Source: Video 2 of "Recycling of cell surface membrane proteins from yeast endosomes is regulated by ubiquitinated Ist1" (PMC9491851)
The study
The authors image fluorescently tagged surface proteins in living Saccharomyces cerevisiae, changing the medium during imaging, to ask which intracellular compartments these proteins pass through.

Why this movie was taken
It follows the methionine transporter Mup1 when its substrate, methionine, is supplied. Wild-type cells express Mup1-GFP (green) and Vps4-mCherry (magenta; Vps4 is an ATPase used as an endosome marker). Panels from left to right: Mup1, Vps4, merge, where overlap appears white. Imaging is Airyscan confocal. 'Methionine' is printed below the merge, and a clock in seconds reads 640 sec in the last frame. The text gives intervals of 4-10 s; a related figure legend gives 2-4 s and a 30 s pulse of 20 µg/ml methionine, and whether these apply here is unsure. No scale bar is visible in the frames supplied.

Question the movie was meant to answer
Does the distribution of Mup1 change over time with methionine, and how does it relate to Vps4-marked compartments?

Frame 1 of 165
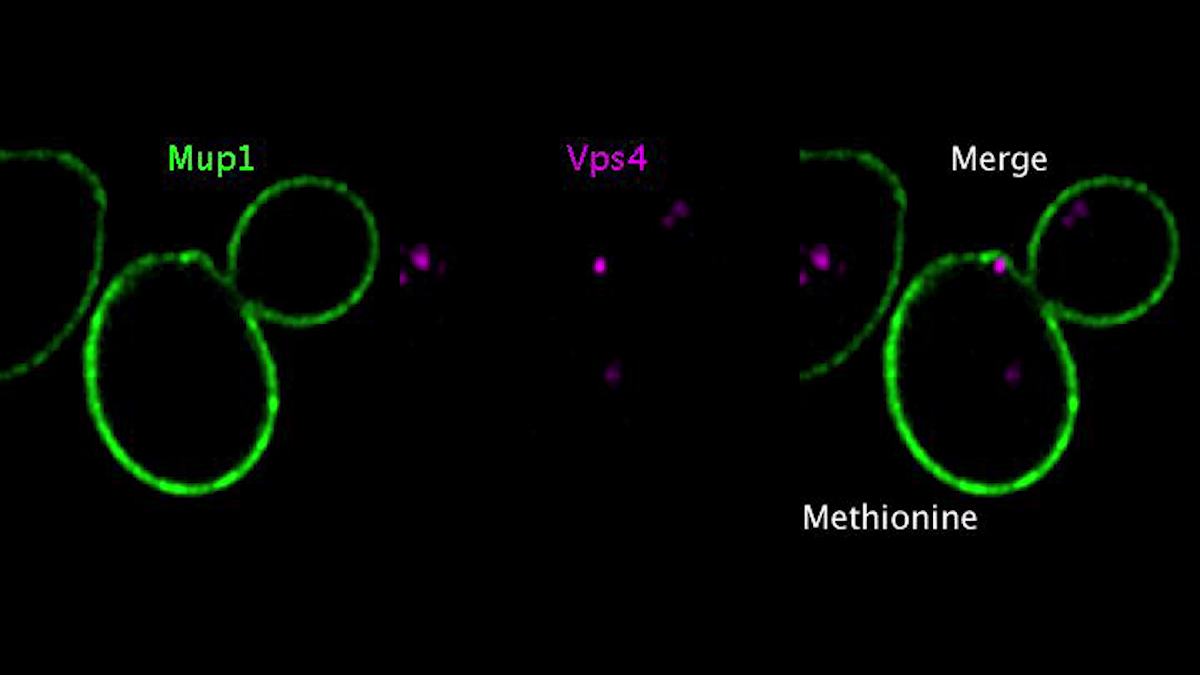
Mup1, the yeast cell's high-affinity methionine transporter, is still almost entirely at the plasma membrane, ready to take up substrate. Mup1-GFP outlines a large cell, the smaller cell attached to it (probably its bud or daughter) and a neighbour, with no clear internal Mup1 spots. A Mup1-labelled line also crosses the junction in this view, so membrane can already lie between the two cells at this level. The slightly uneven rim fits patchy surface organisation; in other work Mup1 sits partly in eisosomes, which it leaves for endocytosis when substrate arrives (PMC10399984).

Other work shows that methionine transport changes Mup1's conformation. The arrestin-related adaptor Art1 then brings in the ubiquitin ligase Rsp5, and ubiquitinated Mup1 is internalised. At endosomes, ESCRT proteins can sort it into internal vesicles bound for the vacuole, but yeast can also return internalised surface proteins to the membrane by endosomal recycling (PMC8617818). Vps4, the ATPase that disassembles ESCRT-III, marks the endosomes where this choice could be made.

Here Vps4 labels only a few puncta per cell, and none contains obvious Mup1. One bright endosome lies just beneath the large cell's surface near the junction, where proximity to the membrane should not be mistaken for cargo delivery. No clock is shown yet, so the printed methionine label cannot time exposure. The test is whether Mup1 enters Vps4 endosomes directly or first appears in compartments lacking Vps4.

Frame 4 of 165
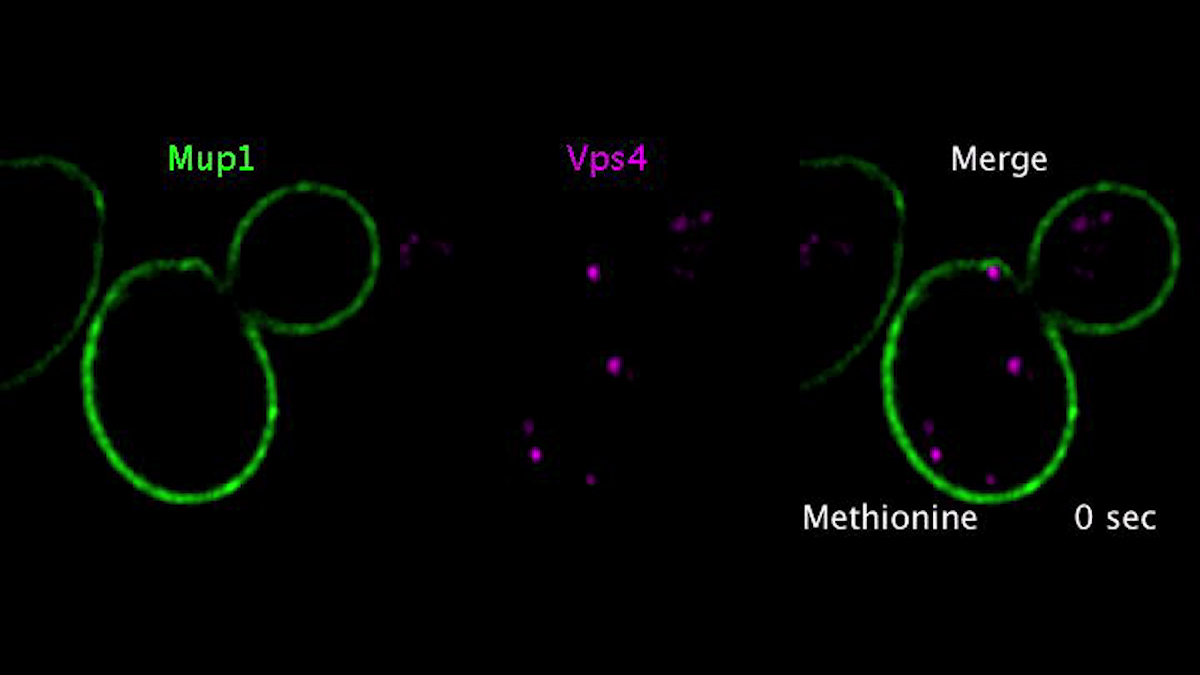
Methionine has not yet visibly moved Mup1: the transporter still lines the plasma membrane of all three cells, with no distinct internal spots. The clock reads zero here, so this is best treated as the baseline. Mup1 signal is about a fifth to a quarter lower in the mother and bud and lower still in the neighbour, all in a single step. A drop shared by all three cells, with nothing gained inside, reflects focus, brightness or bleaching rather than endocytosis.

The Vps4 endosomes look different. The large cell keeps its endosome near the junction, its central one is brighter, and others appear near the opposite end, while the neighbour's bright punctum has weakened. Endosomes probably moved through the thin optical section, or the plane shifted, since new ones are unlikely to form this quickly. None contains clear Mup1, even those lying close to the surface, so these late endosomes start essentially empty of detectable cargo. Later Mup1 signal inside them would therefore point to delivery.

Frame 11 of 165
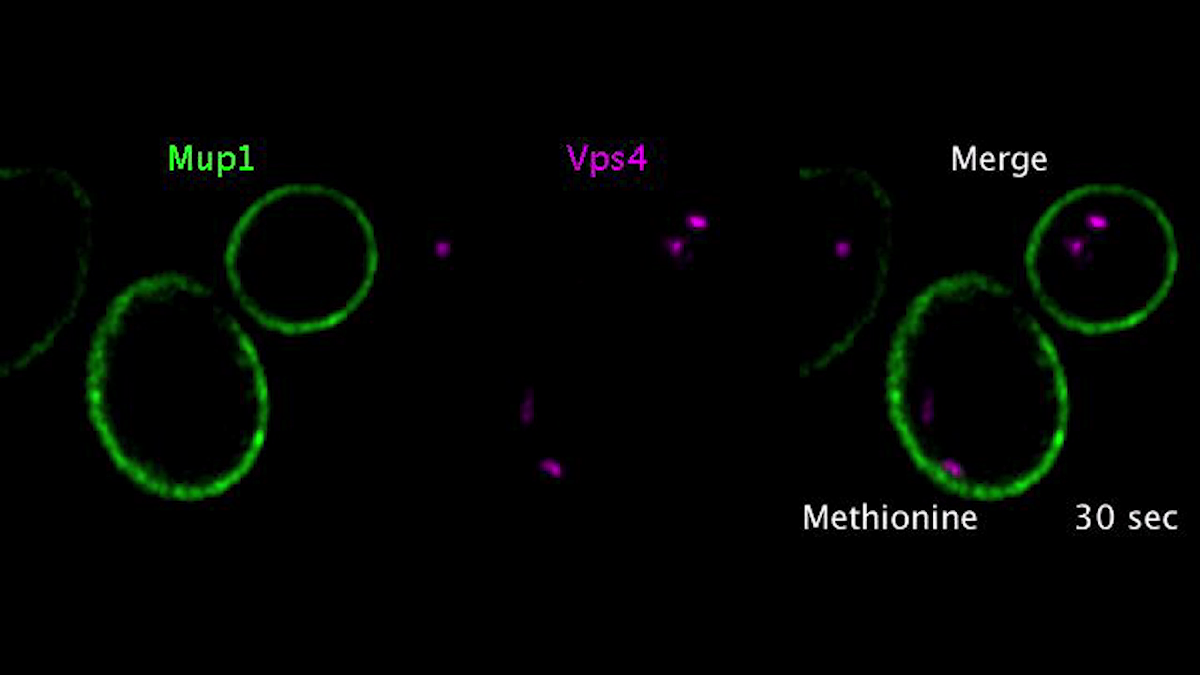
Thirty seconds into methionine, Mup1 is still at the plasma membrane, and no distinct internal Mup1 spots have formed. That lag is plausible: the transporter must first take up substrate, change shape and be ubiquitinated, and a yeast clathrin coat generally needs tens of seconds to a few minutes to mature and pinch off.

The large cell's rim has become broader and patchier. Its outline is also slightly smaller and the neck joining it to the smaller cell has left the section, so the plane has probably shifted off the cell's midline and now cuts the membrane obliquely, revealing Mup1's patchy distribution. Early endocytic clustering could contribute, but cannot be separated from this.

Vps4 endosomes are highly mobile, appearing and disappearing within about 10 seconds in all three cells, including the one near the junction, so individual endosomes cannot be followed reliably. One now touches the large cell's rim, but that contact is not evidence of cargo delivery; those deeper inside still lack detectable Mup1.

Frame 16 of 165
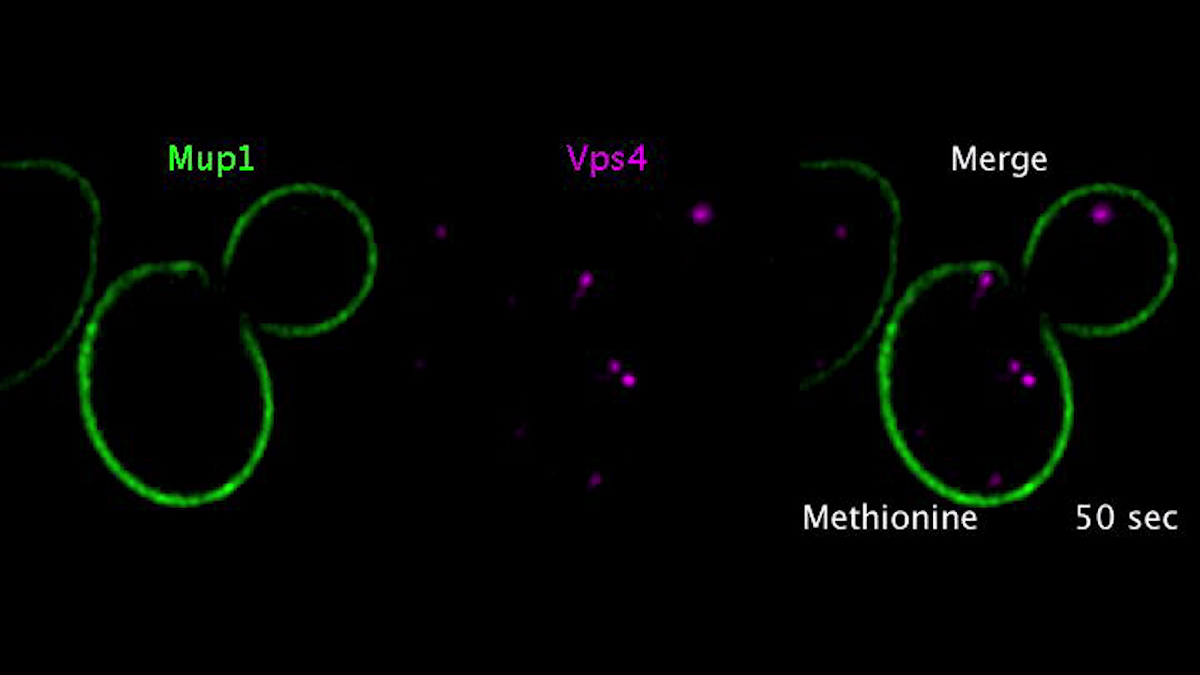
Fifty seconds into methionine, Mup1 still sits at the plasma membrane, with no distinct internal spots, so any endocytosis remains below what this section can detect. The large cell's broad, patchy rim became thin and more even, abruptly, after 40 seconds, as its outline widened and the neck reappeared. The focal plane has evidently returned nearer the midline, so the earlier patchiness was mostly an oblique view of the membrane, not endocytic clustering.

The smaller cell, a closed circle moments ago, now opens toward the large one with no Mup1-labelled membrane across the gap. That supports a bud whose cytoplasm is still joined to its mother, although dividing membrane low in Mup1 would look similar.

Vps4 endosomes have changed places again: the mother shows a close pair on the bud side and one beside the neck, while the bud's cluster has given way to one punctum. With the plane shifting, this cannot be called fusion. The endosomes away from the rim still lack detectable Mup1.

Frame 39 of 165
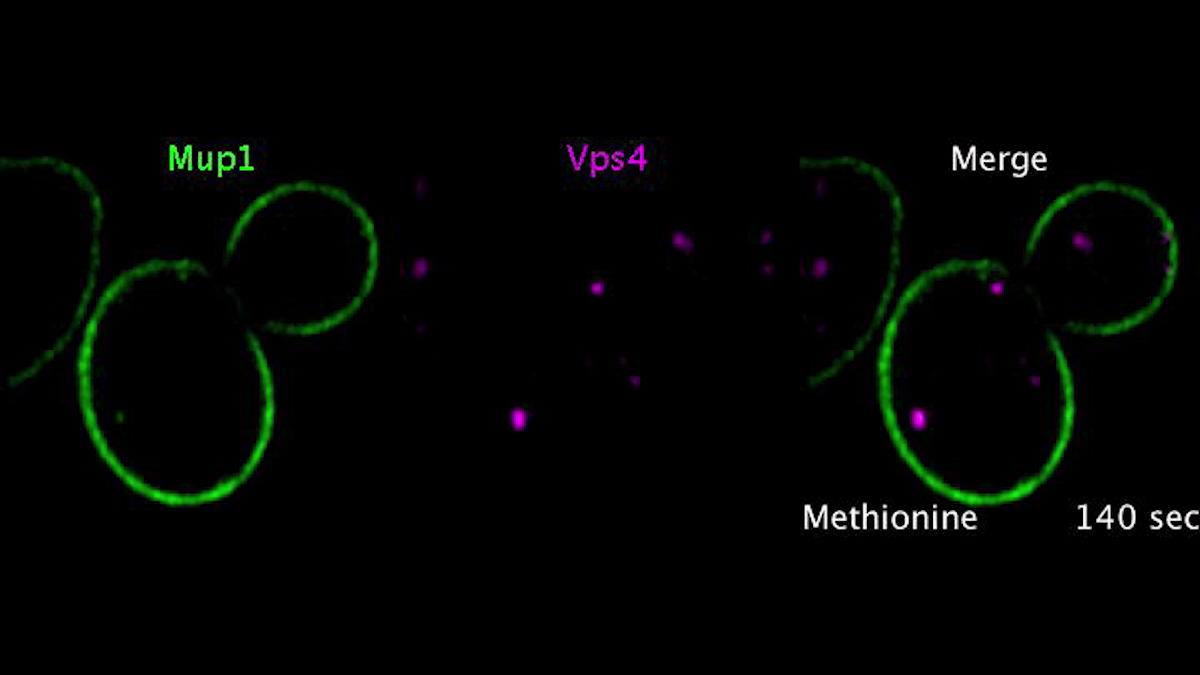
Mup1 is probably beginning to reach the late endosomes. In the mother, a small internal Mup1 spot now coincides with a bright Vps4 endosome well away from the rim. Vps4 puncta have occupied that area since about 60 seconds, sometimes as a pair, and a very faint Mup1 spot coincided with one at 110 seconds but not clearly at 120. Until 130 seconds none of the deep Vps4 puncta carried clear Mup1, including equally bright ones, which argues against bleed-through. Two minutes is enough for ubiquitination and vesicle uptake, but no carriers are resolved, so an earlier compartment is not excluded. The rim is not visibly depleted; only a tiny fraction of Mup1 has moved.

A second Mup1 spot lies just inside the membrane near the neck, beside a Vps4 endosome but not overlapping it. It could be an endocytic intermediate or a membrane fold. A Vps4 punctum has stayed there since 50 seconds, so my earlier claim that endosomes could not be followed was too broad; this one may be tethered. In the bud, Vps4 has returned repeatedly to one place on the far rim since about 90 seconds, while membrane Mup1 there is no brighter than elsewhere. That probably marks an endosome resting against the membrane before it holds detectable cargo.

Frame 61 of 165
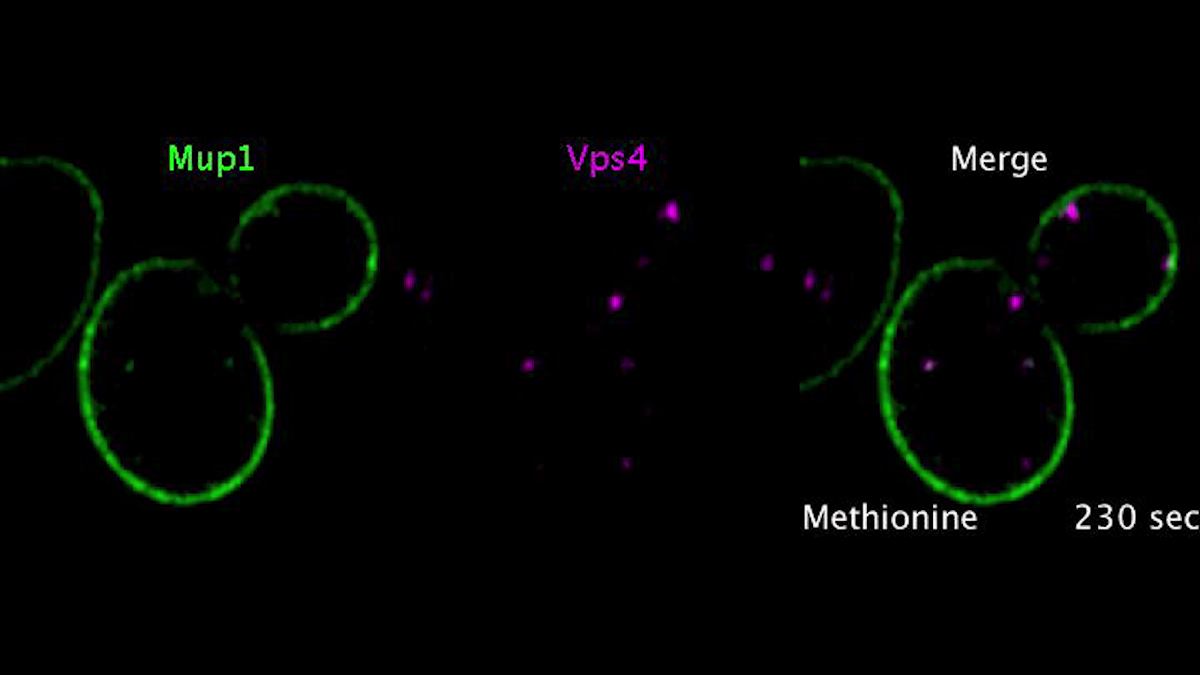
Mup1 is now reaching Vps4 endosomes in both cells. At 230 seconds two small Mup1 spots lie deep in the mother, one on each side, and each overlaps a Vps4 punctum. Both puncta are dimmer in Vps4 than the endosome by the neck, which still has no clear Mup1, so bleed-through is an unlikely explanation. Endosomes therefore probably load unevenly, depending on which of them receive endocytic carriers.

In the bud, the rim site that Vps4 has visited since about 90 seconds has gained cargo: Mup1 there matched the rest of the rim before 170 seconds and is about twice as bright by 200-230. Membrane Mup1 alone would not give that local rise, so an endosome held against the membrane is probably being loaded in place, although a membrane patch is not excluded. A second bud Vps4 punctum near the rim also overlaps Mup1 by 230, but membrane signal limits confidence there.

Delivery deep in the mother is still sparse: at 200 seconds one Mup1 spot sat beside a Vps4 endosome without overlapping it, and at 210 none was clear. The offset spot could be an earlier compartment about to deliver cargo, or an endosome that moved between the two exposures.

The neck endosome stays in the neck region but has shifted deeper since 140 seconds, so any tether is loose. The plasma membrane remains bright; most Mup1 has not been internalised.

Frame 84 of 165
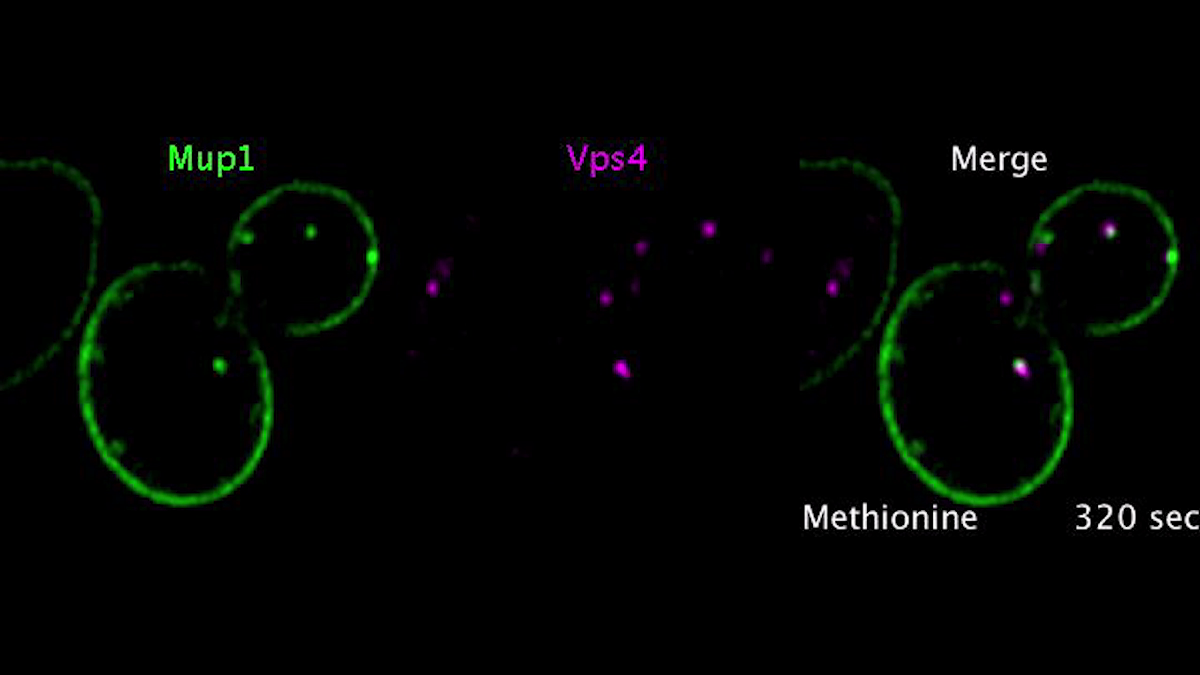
Internalised Mup1 is now brighter and reaches deep into the bud as well as the mother. A Vps4 endosome well inside the bud, where the rim cannot create false overlap, carried only faint Mup1 from 270 to 300 seconds. By 320 seconds a punctum there holds a bright Mup1 spot, as does one in the mother. This fits continued delivery, though different endosomes may have entered the section. At the bud's far rim the site loaded earlier has become nearly three times brighter in Mup1 than the surrounding membrane, with Vps4 still there.

The overlap is often partial. In the mother, Mup1 sat on the same side of a Vps4 punctum at 290 and 300 seconds, and at 320 the bud's offset points the opposite way. A constant shift between the two channels therefore cannot explain all of it, although a small one is likely. Mup1 may occupy part of an endosome or a neighbouring compartment, although movement between exposures could contribute.

More Mup1 patches now lie just inside the mother's membrane, mostly without Vps4. They could be early endocytic compartments or membrane folds. The neck endosome still lacks clear Mup1, and the plasma membrane retains most of the transporter.

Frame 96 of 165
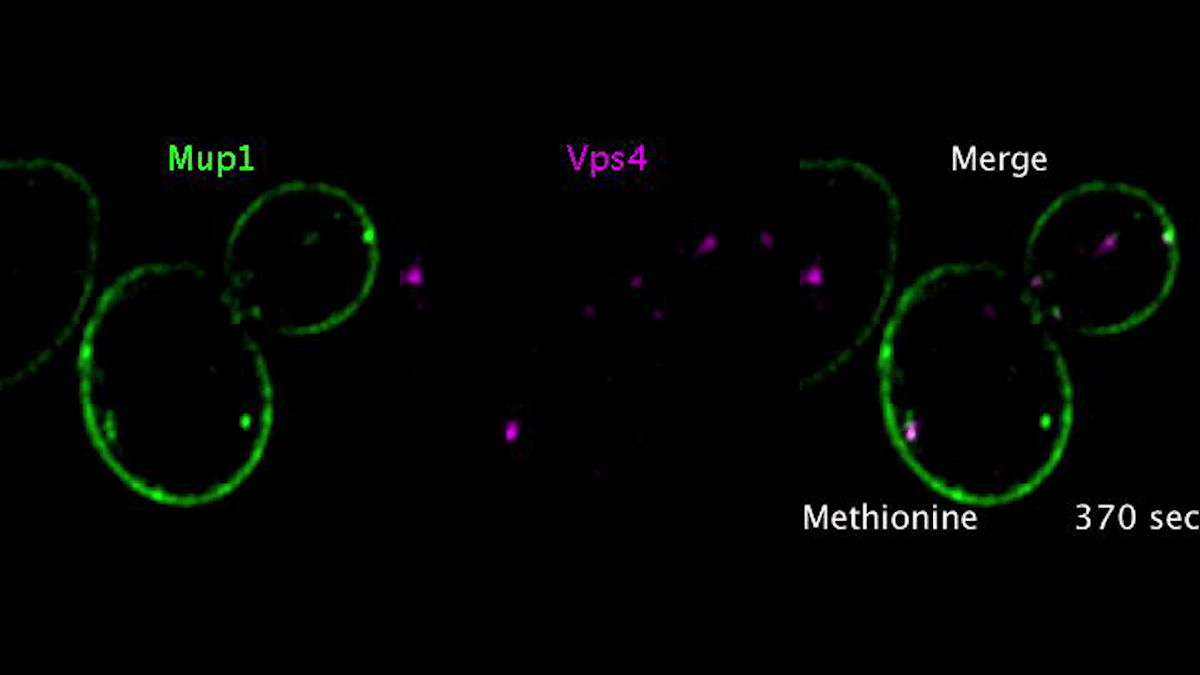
Mup1 is now probably in two kinds of internal structure: Vps4 endosomes and compartments without detectable Vps4. At 370 seconds a compact, bright Mup1 spot lies just inside the mother's membrane with no Vps4, where only a faint patch was seen at 360. An earlier endocytic compartment is plausible, though a membrane fold or arrival from another plane could look similar. On the opposite side, a Mup1 patch has kept a faint Vps4 signal beside it since 320 seconds. Vps4 brightened there from 360, with partial overlap by 370. This may be cargo meeting or maturing into a late endosome, but the endosome may simply have come into focus.

In the bud, a bright Mup1 spot and a Vps4 punctum shifted together along the rim, which makes chance overlap with membrane Mup1 less likely.

My claim of accumulating bright spots was premature: the bud's inner endosome had lost most of its Mup1 signal by 330 seconds while Vps4 stayed bright. The neck endosome still lacks clear Mup1, and most Mup1 remains at the surface.

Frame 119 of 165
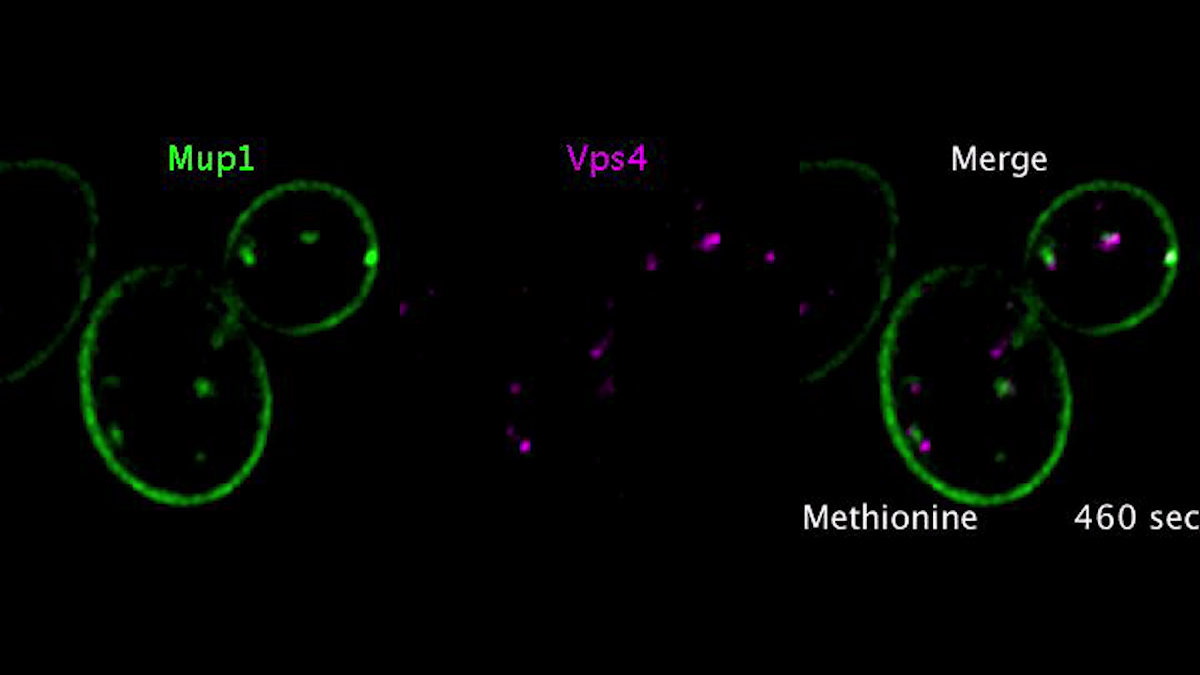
Mup1 now appears at Vps4 endosomes at several sites in both mother and bud, so cargo is probably still reaching late endosomes. The Mup1 patch deep to the mother's membrane, which only partly overlapped Vps4 at 370 seconds, coincides with it at 380 and 400. At 440 two Mup1-bright, Vps4-positive structures lie on that side, but both carry weaker Mup1 by 460, so turnover and movement through the section cannot be separated.

The opposite Vps4-free spot persisted at 380 and was gone by 400. A spot deeper inside at 410 adjoins Vps4, which could be that compartment meeting or becoming a late endosome, but the gap breaks the track.

The bud's inner endosome regained bright Mup1 at 430, and at 460 another Mup1 spot near the neck has Vps4 at its edge. Such side-by-side signals could be neighbouring compartments, endosomal subdomains or movement between exposures.

The neck itself is changing. It lacked continuous Mup1 membrane from 50 to 390 seconds, and now Mup1 patches gather across it and begin to join the two sides. Membrane closing between mother and bud, as in cytokinesis, would look like this, but the plane is also drifting slowly, so closure is only a possibility. The crowding hides whether the neck endosome carries cargo. The plasma membrane still holds most Mup1.

